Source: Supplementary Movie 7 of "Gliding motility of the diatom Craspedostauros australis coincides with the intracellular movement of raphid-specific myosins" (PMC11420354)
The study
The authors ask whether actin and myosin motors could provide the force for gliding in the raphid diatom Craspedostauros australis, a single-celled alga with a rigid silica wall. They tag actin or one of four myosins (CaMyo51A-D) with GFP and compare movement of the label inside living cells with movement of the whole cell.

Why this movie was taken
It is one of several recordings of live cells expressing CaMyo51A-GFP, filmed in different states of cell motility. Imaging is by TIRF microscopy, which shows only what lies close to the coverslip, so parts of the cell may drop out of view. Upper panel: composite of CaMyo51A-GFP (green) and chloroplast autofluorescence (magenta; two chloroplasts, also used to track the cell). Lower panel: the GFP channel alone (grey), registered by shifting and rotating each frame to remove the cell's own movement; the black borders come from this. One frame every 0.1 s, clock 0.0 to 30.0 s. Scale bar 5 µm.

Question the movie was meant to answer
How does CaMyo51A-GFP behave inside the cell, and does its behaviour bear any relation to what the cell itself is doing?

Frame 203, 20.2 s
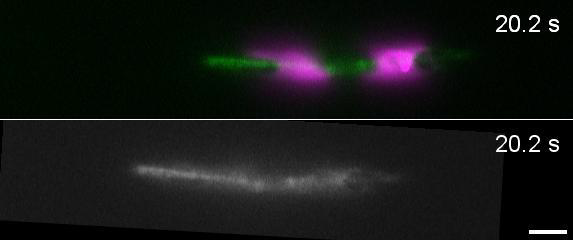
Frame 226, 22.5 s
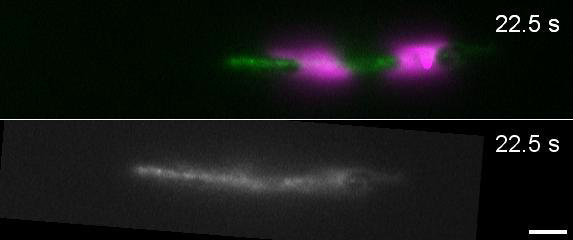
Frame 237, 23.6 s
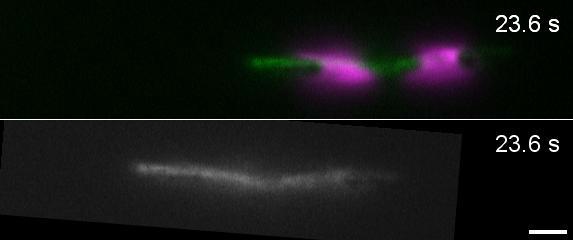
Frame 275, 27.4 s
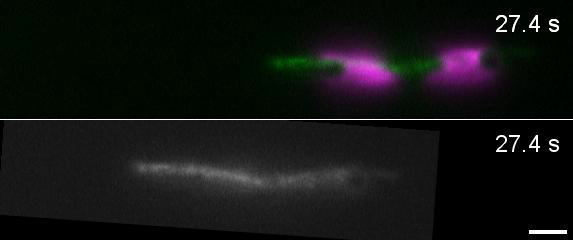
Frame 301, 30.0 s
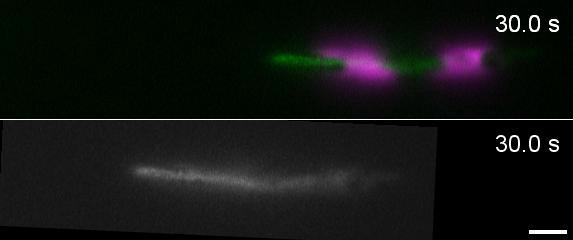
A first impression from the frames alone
The fastest burst coincides with an apparent see-saw of the cell, as contact seems to shift from the leading to the trailing half. Seen: the sharp, bright lobe of the leading chloroplast is still clear at 23.1 s and gone at 23.6 s, across the roughly 6 µm/s burst. Over the same interval a dark notch becomes clear at the outer edge of the trailing chloroplast, below the CaMyo51A line, and it stays to the end. The notes treated the lobe loss as roll or tilt but did not mention the opposite change at the trailing end. Known: each valve of a naviculoid raphid diatom has two raphe branches, and TIRF contrast depends on depth. Inference: the leading half lifted while the trailing half settled, so the burst may be a handover of adhesion from one raphe branch to the other rather than a rise in motor drive. Cause and effect cannot be ordered from the sampled frames.

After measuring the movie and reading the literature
Gliding diatom lurches as its front dims
In one lurch by one gliding diatom, about 3 µm in 0.8 s, the front half dimmed as if lifting off the glass and the cell seemed to roll, but the rear half did not brighten as a see-saw would predict.

First, what could not be tested: cell height was not measured, the driving motors are unlabelled, and the central claim rests on one event in one cell. In no other movie measured did a burst come with a comparable one-ended fade (0 of 3 moving cells).

A raphid diatom glides on adhesive strands extruded through slits in a rigid wall. In TIRF, brightness falls steeply with distance from the glass, so a half that dims in every label has probably lifted. The first reader proposed that adhesion passed from the front raphe branch to the rear one during this cell's fastest burst.

The events are real. From 23.0 to 23.8 s the cell moved 3.0 µm, with raw speed reaching 5.8 µm/s. Both chloroplasts and all edges moved together. The leading lobe lost 58% of its edge sharpness, the leading chloroplast 25% of its signal and leading GFP 28-30%, against 2-4% in the preceding interval. Chloroplast separation stayed at 97-99 px. A chloroplast shifting inside the cell would not dim GFP as well.

The rear did not do the opposite. Its chloroplast dimmed 6% and its GFP tail followed the existing decline. The notch had been gaining contrast since about 5 s and sharpened by darkening. Settling without brightening remains possible if the rear already touched the glass.

The chloroplasts shifted half a micrometre sideways while the tail GFP line shifted as far the other way relative to them. The raphe line therefore hardly moved, which fits a roll better than a sideways recoil. Lift, roll or both is the best reading.

The cause is untested. The cell slowed and stopped turning just before the burst, then lurched and stalled by about 25.5 s, as release of a strained adhesion would predict. Against this, three slower bursts here show no lobe step, and at 28 s the front dimmed again with no burst. In other movies S10 reached 5.1 µm/s with little change between halves, though its whole signal fell 11%; S3 showed one smaller ratio change during a burst. Lift and speed start in the same frame, so neither is the cause on this evidence.

Supplementary Fig. 10a plots this burst, flattened to about 2.3 µm/s by a 2 s moving average, and the text warns that height varies in gliding. A 2026 paper on this species shows that either half can lose contact and suggests severed strands. What remains new is the timing in this one event. Fast height imaging over many bursts would decide it.

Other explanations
1. See-saw handover of adhesion (about 12%). For: leading half fades, notch sharpens behind. Against: trailing chloroplast -6%, GFP no better than control; notch darkens on an older trend. Caveat: if the rear already touched the glass, settling need not brighten it. At 28.0-28.2 s the front dims again (GFP x0.83-0.88) with no burst, only slight backward motion; the GFP tail rises x1.06 but the trailing chloroplast falls 393k to 359k, so this is not a clean see-saw either.
2. Rise in motor drive that lifts or rolls the cell (about 30%). For: speed and fade pass threshold in the same frame. Against: other bursts lack the fade. Not excluded; driving myosins unlabelled.
3. Chloroplast moving inside the cell as the whole cause (about 5%). Against: GFP in the same half falls 28-30%; chloroplast separation stays at 97-99 px.
4. Focus, bleaching, flicker or uneven illumination (about 5%). Against: one half only, within 0.8 s, no further fade over the next 1.4 µm of travel. Flicker of 3-4 frames is present.
5. Roll without lift (about 25%). For: GFP line shifts against the chloroplasts in tail and centre, and shifts back at 28 s. Against: the GFP line itself dims in the front only.
Rivals 2 and 5 can hold together, so figures need not sum to one.

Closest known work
Nearest: PMC13056149 (PNAS 2026; opened), same species. Interference reflection shows cells losing and regaining contact with one raphe branch, leading or trailing, with abrupt changes in path curvature; lifting is suggested to follow halted EPS secretion or severed strands; Movie S8 shows both halves alternately detaching. Same: one-ended loss of contact while gliding. Different: the IRM supplementary movie listing I read gives 0.25 fps and relates contact to curvature. Left as new: one event, at 0.1 s, in which a one-ended fade coincides with a speed burst, without direct height.
PMC11962607 (PNAS 2025; opened): jerky gliding, pivots of partly adhered cells and out-of-plane tilting; no burst-linked lift in the passages read.
Gutiérrez-Medina and colleagues, known only as cited in the source paper: jerky bead motion attributed to elastic snapping of EPS strands.
PMC10547550 and PMC6517400: search hits, not opened.

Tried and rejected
Tracking artefact of the vanishing lobe: rejected. Trailing settling: not found in chloroplast or GFP; sensitivity is limited, since the only gain the GFP measure registered was x1.06 at 28 s, with the trailing chloroplast falling. Sideways recoil: withdrawn as independent evidence, because chloroplast centroids moved about as far as the tail GFP line moved the other way relative to them; the GFP line was not tracked directly in the lab frame. Lift as a feature of bursts in general: 0 of 3 other bursts in this movie; S10 at 5.1 µm/s has ratio change 0.01 but an 11% fall in total signal; S8 at 2.7 and S3 at 3.4 µm/s have 0.001 and 0.004, yet S3 at 2.0 s (2.7 µm/s) has 0.105, a smaller change that agrees with the reading. Chloroplasts in S8 and S10 are bright and broad, so the measure may be insensitive there. Speed against ratio change: r=0.57 here (driven by one event), 0.40 in S10, 0.28 in S3, -0.22 in S8. S9: right/left ratio 0.74 to 0.38 without gliding, but both chloroplasts dimmed, so bleaching may contribute. S12 (r=0.65) discarded as contaminated, not as negative. Order of lift and speed: not separable.

